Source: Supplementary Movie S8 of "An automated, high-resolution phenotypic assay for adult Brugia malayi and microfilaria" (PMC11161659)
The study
The authors film single Brugia malayi, thread-like parasitic nematodes that cause lymphatic filariasis, in vitro, and use their own software (BrugiaTracker) to measure movement and body shape with several parameters, for adults with and without anthelmintic drugs.

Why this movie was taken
It is an example of the adult tracking output, here for one adult male worm in 10 µM ivermectin; companion movies show a control worm and one in albendazole. The worm was kept in medium at 37 °C for 24 h before imaging, then placed in 10 µL of solution in a circular indentation of a microplate lid under a coverslip. Stereo microscope, greyscale, no fluorescence. The software detects the circular well; the surround appears black. Red: ellipse fitted to the worm's body, used for eccentricity and angular velocity. Blue: path of the body's centroid. Recording was at 5 frames per second; the movie's playback timing is not stated, and there is no clock or scale bar.

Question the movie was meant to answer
How do the worm's position, posture and fitted ellipse behave over time in this drug concentration?

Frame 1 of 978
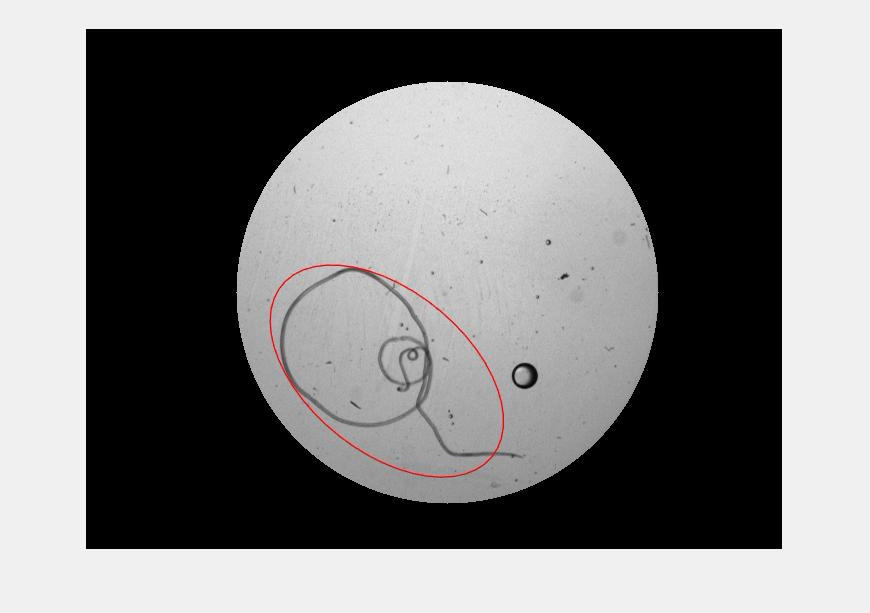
The system is one adult male *Brugia malayi*, a thread-like nematode whose body is a pressurised tube inside a flexible cuticle. Longitudinal muscles beneath the cuticle bend it: in nematodes generally, cholinergic motor neurons contract muscle on one side while GABA-releasing neurons relax the opposite side, and fluid pressure restores shape. With no limbs and no circular body-wall muscle, the worm moves only by coiling, uncoiling and passing bends along itself.

Ivermectin is known to hold glutamate-gated chloride channels open, silencing neurons and muscle that carry them. The experiment asks how much movement remains at 10 µM, far above the 20–70 nM reported in human serum. In another in vitro study, a tenth of this dose slowed adult males only by 24 h [PMC7726798], so slowing is expected but paralysis cannot be assumed.

The worm now holds bends of very different tightness: one broad loop, a smaller coil carrying a tiny ring short of its hooked tip, and one end extended past a sharp bend. The ringed end is probably the tail, since male filariae typically have a ventrally coiled tail, but the head cannot be identified here. The extended end projects beyond the fitted ellipse, which summarises overall body spread rather than outline. The body is not uniformly limp or straight, but one frame cannot distinguish active bending from a fixed posture, and no centroid path exists yet.

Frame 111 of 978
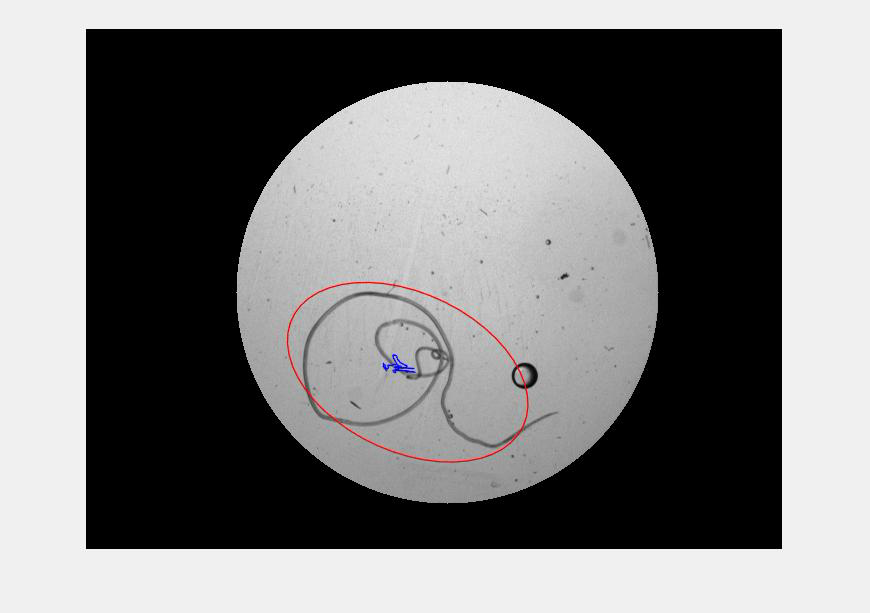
The worm is actively bending, so 24 h in 10 µM ivermectin has not paralysed it. Its extended end swings inward across the loop, curls back toward the well centre, then reaches out again, while the strand behind it bends first one way and then the other. The broad loop is also repeatedly indented and rounded out. Such reversals imply that muscle on opposite sides still contracts and relaxes locally, which passive drift would not produce. One bend hardly changes: about a sixth of a well diameter from the free tip the body nearly always turns roughly 60° to the same side, so the straight end is mostly swung by the strand behind it. That standing bend could be held muscle tone or a fixed set of the cuticle.

The drug may still be acting. Its channel gene *avr-14* is expressed in the male's reproductive tract, lateral chords and body muscle near the tail [PMC4095040], so partial silencing is plausible. The centroid only shuttles within a small patch, covering about a quarter of the path per frame seen in the companion untreated worm; one worm each cannot assign that to the drug.

Activity is uneven: the inner coil shifts and loosens, but keeps its small ring, consistent with a male tail. The ellipse becomes nearly round as the end folds in, then elongates as it extends, so eccentricity here tracks posture.

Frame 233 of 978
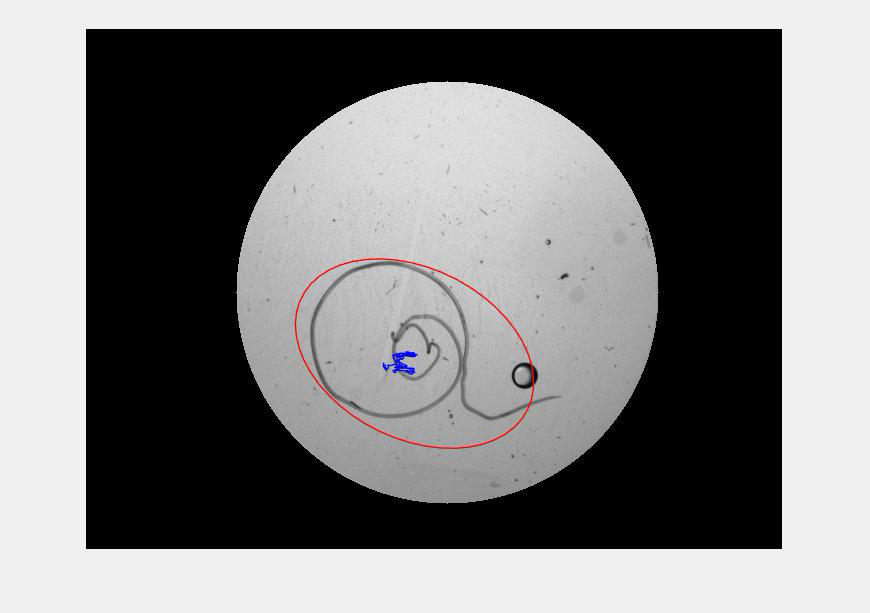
The worm keeps driving local bends, most of them in the strand behind its free end. That strand bulges outward, sinks across the inner coil, lifts off in a step-like kink and settles against the coil again, carrying the free end down to the well edge, out sideways and back. The standing bend near the tip persists through all of this. Alternating muscle bias in the strand probably does the work, with the terminal stretch carried along.

The far side of the broad loop changes less: it holds a blunt corner at first, flattens at times, and is otherwise an even arc. It probably reflects steady tone or cuticle elasticity, with less active bending there.

The inner end is also active. Its tiny ring repeatedly narrows to a short fold and opens again, and at the end it is a narrow spike on a wider spiral, with the hooked tip reaching to the coil's wall. A tight helical tail tilting out of the focal plane could make a ring look like a fold, so this need not mean that its curvature is lost; relaxation on one side is the alternative.

The broad loop shifts slightly, but the centroid still retraces a small patch. Ivermectin has therefore not produced visible progressive paralysis over this interval, though subtler slowing remains possible.

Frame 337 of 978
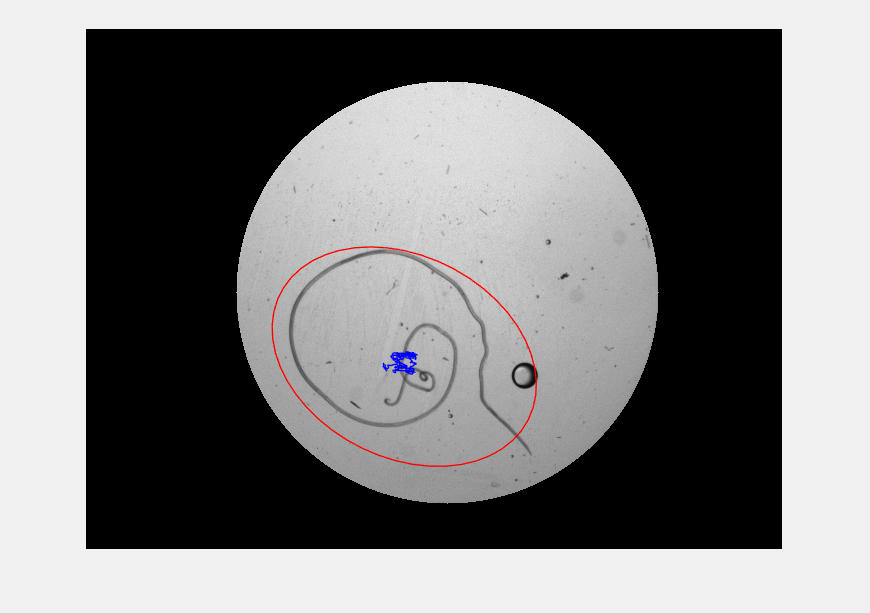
The worm is still bending actively, and now the whole broad loop takes part more clearly. The strand leading to the free end repeatedly peels away from the inner strand, closes against or crosses it, then parts again. The far side flattens and kinks partway through, so that region can bend too. By the end, several small alternating bends line the outer strand, so neighbouring muscle regions probably have opposite dorsal-ventral bias at once.

The inner end restores its tiny ring soon after the interval begins, loosens it into a wider open hook, then tightens it again and keeps it while the surrounding coil shifts and widens. The hooked tip beyond it changes direction separately. Such returns fit a tonic curvature, probably the male tail's, that is only briefly overridden.

The free end sweeps back and forth while staying extended, and the ellipse tilts with it, so angular velocity here partly reports that swing rather than whole-body turning. The centroid stays in its small patch, with no visible progressive loss of movement.

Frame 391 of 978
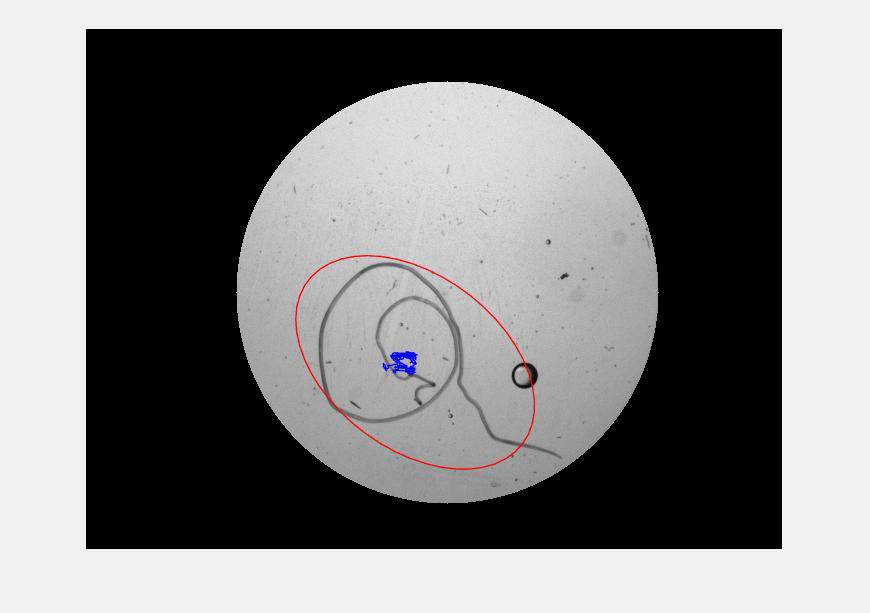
The worm is redistributing its length among its coils. The broad loop contracts as its far side draws inward, while the inner coil widens until it lies against the strand leading to the free end, which reaches further out. Body-wall muscle probably shifts tone over long stretches, letting segments slide past one another, though thin-layer confinement may guide this sliding.

Before this, the free end swings outward, sharply back, then out again, while the loop becomes angular, rounds out and later kinks on its far side. These changing bends show that local muscle control survives ivermectin exposure; they do not show whether its strength or timing is normal.

The tight curl lasts through most of the widening, then opens into a sharply bent hook, again fitting a tonic curvature that can be overridden. The ellipse lengthens again as the free end extends, yet the centroid stays in its old patch: substantial posture change yields almost no net displacement.

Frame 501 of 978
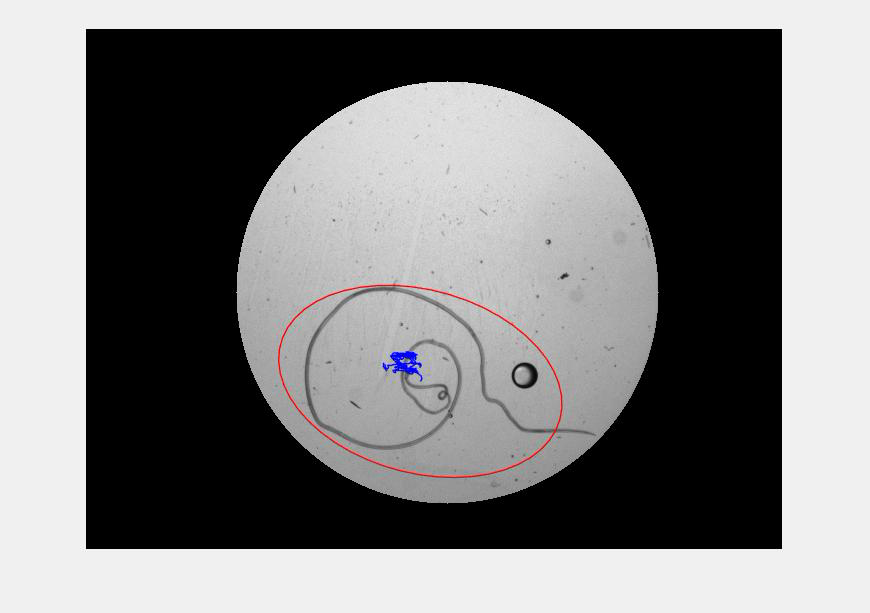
The worm reverses its earlier redistribution: the inner coil shrinks and shifts toward the free-end side while the broad loop enlarges, so body length moves back outward. Along the strand to the free end, a sharp outward kink builds, folds back across the inner strand, then smooths as the strands part. Such a local, transient bend probably reflects one-sided muscle contraction, though sliding against the inner strand could add to it.

The inner end at first loses its ring altogether, unrolling into a zigzag whose tip reaches the loop wall; the tiny ring then re-forms, again short of the hooked tip, and the whole end folds into a compact curl. This qualifies my explanation of a simple tonic tail curl: active, shifting flexion probably contributes, yet the ring comes back.

The free end swings inward, then sweeps back out to a long reach, and the ellipse first rounds, then elongates and tilts with it. The centroid makes only a short excursion from its patch, so movement persists at 10 µM ivermectin with little net travel.

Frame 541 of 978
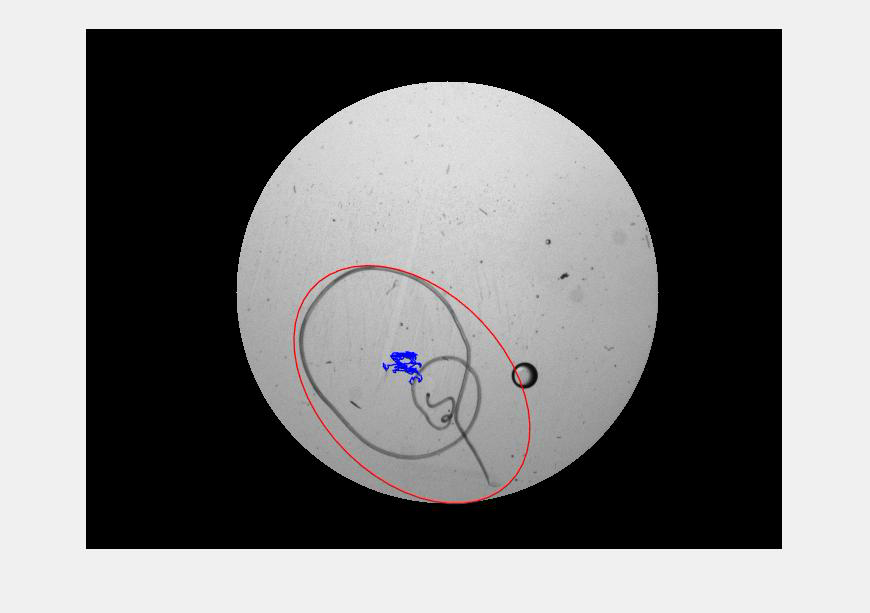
The worm folds its free end back across its own coils. A sharp inward kink forms in the strand behind that end, then the end swings rapidly across the inner strand, leaving a tight outward corner. The corner broadens and flattens while a separate kink appears and fades on the far loop. Local muscle contraction and relaxation probably drive this sequence, with cuticle elasticity and internal pressure helping the bends smooth out. Kinks at separate sites do not by themselves show a travelling wave.

The inner end keeps a tiny closed loop while the tip beyond it extends back across the coil, changing shape. This supports regional control of flexion near the probable tail rather than one uniform tonic curl. The inner coil later widens again.

The ellipse becomes rounder during the fold, then elongates at a steeper tilt as the free end straightens. The centroid makes only a small hook beside its old patch, so large but poorly propulsive bending persists at 10 µM ivermectin.

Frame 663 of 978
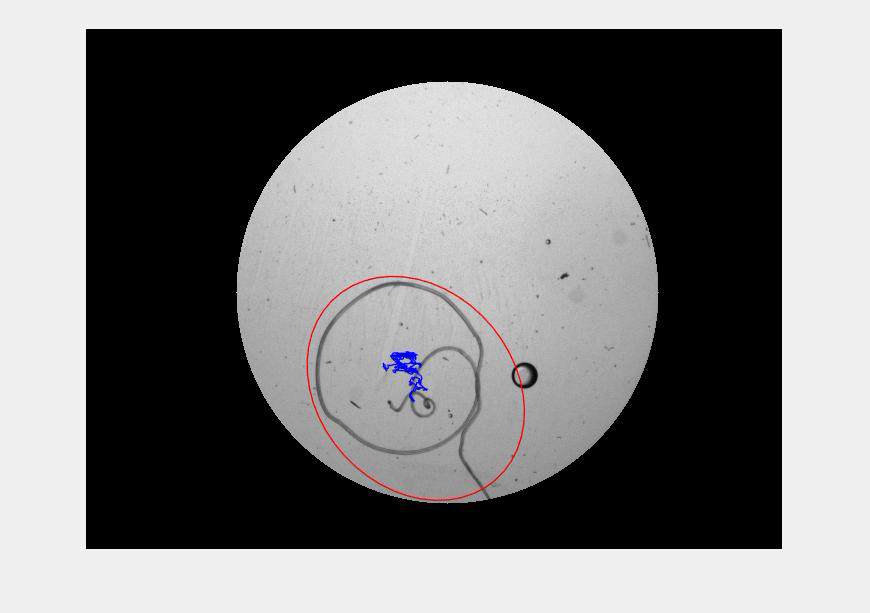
The worm now shifts slightly as well as bending: its broad loop becomes rounder and moves toward the well edge reached by the free end. The centroid leaves its old patch in small zigzag steps, qualifying my earlier emphasis on near-zero travel, though the displacement remains short relative to the well.

The strand to the free end first draws into a deep inward bend, with an outward bulge behind it. These bends then appear closer to the free end and flatten until the strand lies along the inner coil. This order suggests dorsal-ventral muscle bias passing along the body, but the bends could also be separate. Such a wave could pull the loop along; passive sliding may contribute.

The inner end goes from zigzag to compact curl, then forms a small loop with its tip free beyond it, again showing regional flexion. Because the free end meets the detected well boundary, its tip may be cropped, slightly biasing ellipse and centroid. Ivermectin still has not stopped coordinated-looking bending.

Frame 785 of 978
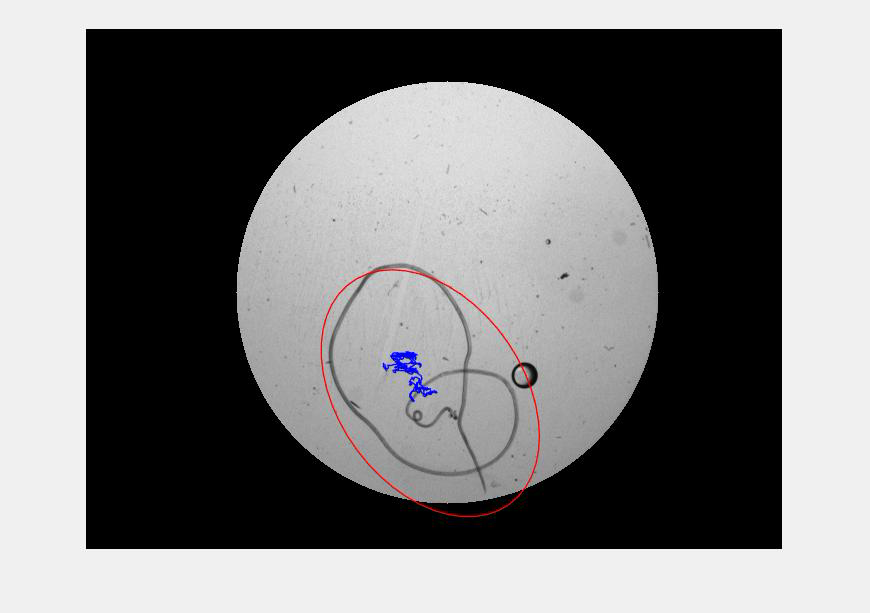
The worm withdraws its free end from the well edge in two swings and then redistributes body length among its coils again. After an outward corner forms and smooths in the strand behind it, the end swings out sideways and drops back to the edge. Small alternating bends then line the strand, and a second sideways swing carries the end off the edge before it folds back across the inner coil, leaving a sharp corner nearer the broad loop. Contraction on one side of the body probably drives the fold, while retracted length may help buckle the strand.

The corner soon straightens as the broad loop narrows and the inner coil widens past the strand. This change is quick compared with the earlier bending, so muscle-driven shape change probably combines with sliding between overlapping segments.

The inner end also reshapes, from a small loop to a compact zigzag, then a tiny ring beside a wavy stretch. The centroid makes only a short sideways excursion while the ellipse rounds, then elongates and steepens. Large, rapid posture changes therefore persist in ivermectin, with little net travel.

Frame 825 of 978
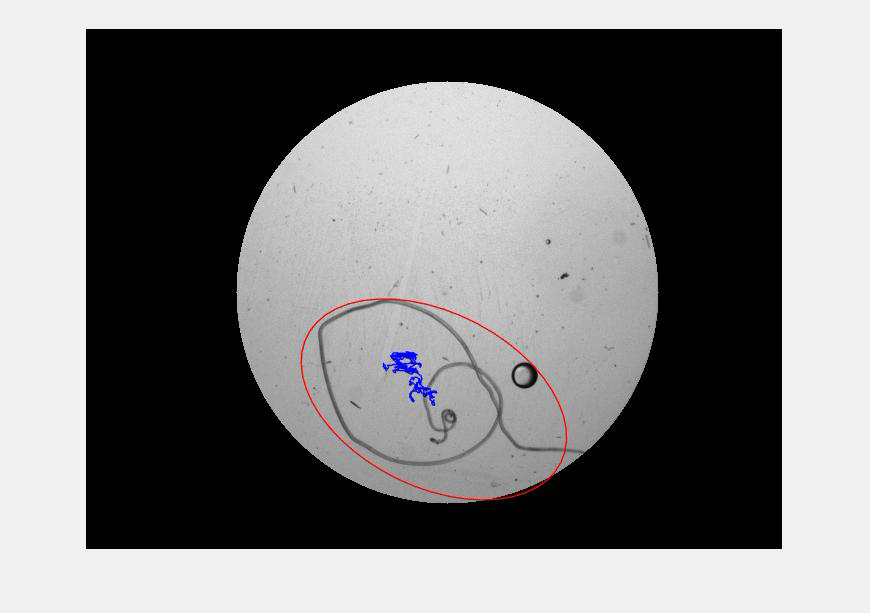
The worm swings its free end outward in a broad arc, then partly reverses, so muscle on opposing sides of the strand behind it probably still takes turns dominating. The end turns from pointing down the near side of the well to a sideways and then recurved reach, before dropping back and meeting the well edge again. The sharpest bend stays at the same distance from the tip, and on the same side, while that stretch of body is carried outward. It has done so since the start, so it is a held or structural flexion, not a wave running to the tip; it says nothing against bends moving in the strand farther back.

The inner coil narrows, and by the end its outer arc lies against the strand. Late and abruptly, the rounded far loop sharpens into a corner, probably from local contraction, though tension from the reaching strand could add to it. The inner end keeps a tiny ring while the tip beyond it reorients and hooks.

The ellipse becomes flatter in tilt as the end swings out, yet the centroid makes only small steps, about a third shorter per frame than over the first 233 frames. Movement in ivermectin continues, but the early pace of whole-body shuttling is not maintained; the altered posture could explain part of that.

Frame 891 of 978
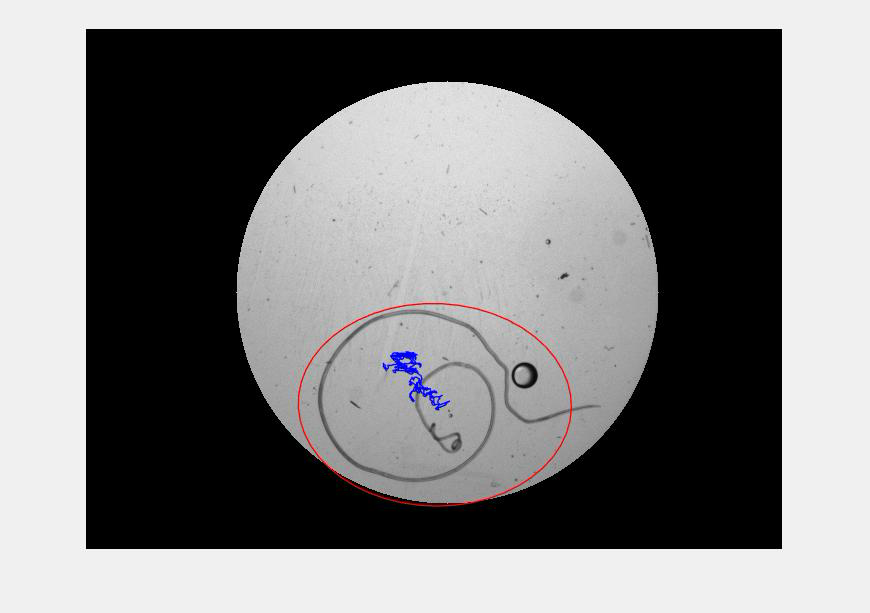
The worm repeats a sweep of its free end while its strand and broad loop change shape together. The end drops to the well edge, then swings outward and curves back. The standing bend near the tip flattens to roughly 40° while the end is extended and sharpens to about 65° afterwards, but never disappears. Muscle tone can therefore probably adjust it, while most of the swing comes from bends farther back in the strand.

The far-loop corner rounds out as the strand bulges outward. It reappears when the strand lies smooth along the inner coil, then rounds again as the strand bulges, although the end is still extended. This fits body length shifting between the two regions, giving strand tension a larger role in the corner, but separate contractions remain possible. The bubble beside the strand may also shape its kink.

The inner end folds into a zigzag, opens into a wider loop, then regains its tiny ring. The ellipse rounds, then widens sideways, while the centroid makes short steps. At 10 µM ivermectin, repeated, reversible bending still yields little travel.

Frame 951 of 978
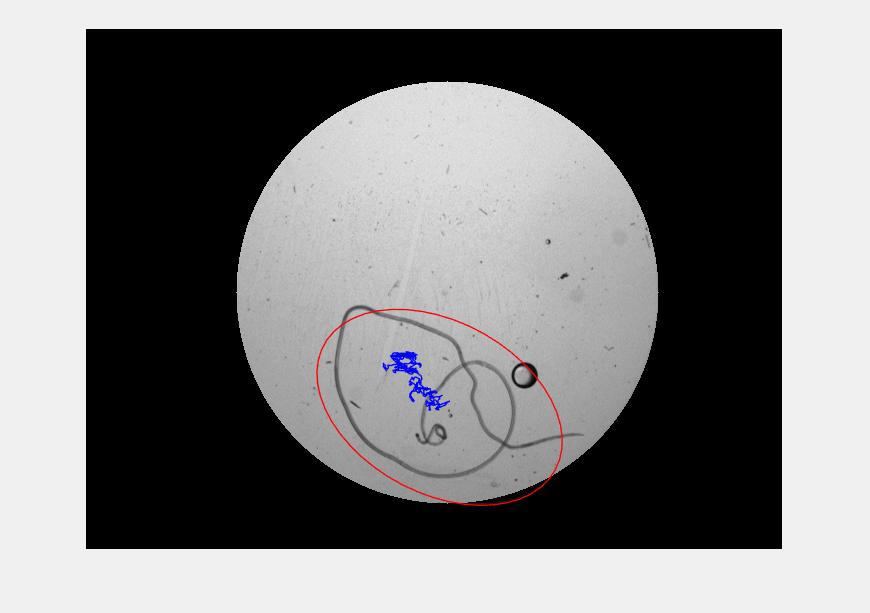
The worm repeats its free-end sweep, then rapidly redistributes body length into its inner coil. The end drops from its sideways reach to the well edge, stays there for a while, then swings outward again as the strand behind it recurves; the standing bend near the tip is kept throughout. This repetition suggests that the motor circuit still alternates muscle bias in the strand, though not necessarily with a regular rhythm.

The far-loop corner forms and rounds out while the end is still reaching or dropping. Later a shallow indentation appears beside it and fades, then the corner returns abruptly and much sharper. It lies closer to the free end along the body than the corner that ended the previous outward swing, so the two are not one fixed hinge. This time the strand is strongly bent and crosses well inside the widening inner coil, rather than lying taut. That weakens my strand-tension explanation and favours local contraction or buckling as the loop narrows.

The inner end opens into a small folded loop, then regains its ring with a hooked tip beyond it. The ellipse rounds, then elongates and tilts, while the centroid hardly advances: ivermectin has still not stopped large posture changes.

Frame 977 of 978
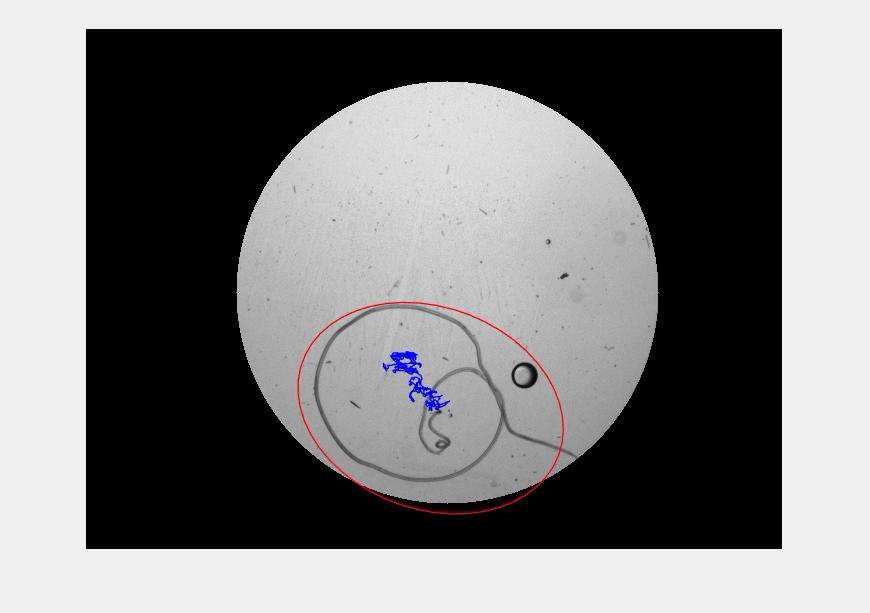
The worm ends the movie still bending, with its free end making another reversible sweep while the far loop repeatedly sharpens and rounds. The end first lifts toward the bubble as the strand behind it sinks deep into the inner coil, then drops to the well edge as the strand moves back out along the coil. The far-loop corner returns both at the raised position and during the drop, with the strand differently shaped each time but at nearly the same stretch of body and place in the well. This further favours recurrent local contraction over strand tension alone, though buckling or contact with the surface remains possible. The corner finally opens into a broad, round loop, so muscle there has probably relaxed while elasticity and internal pressure restore the curve.

The inner end keeps its tiny ring, but the hooked tip folds back into the coil, forms a zigzag and partly opens.

The ellipse rounds again, while the centroid stays near the end of its short track. Over the whole record the centroid of this worm covers about a fifth of the path per frame of the companion untreated worm, so 10 µM ivermectin goes with highly changeable posture but much less whole-body movement. One worm in each condition cannot show that the drug is the cause.

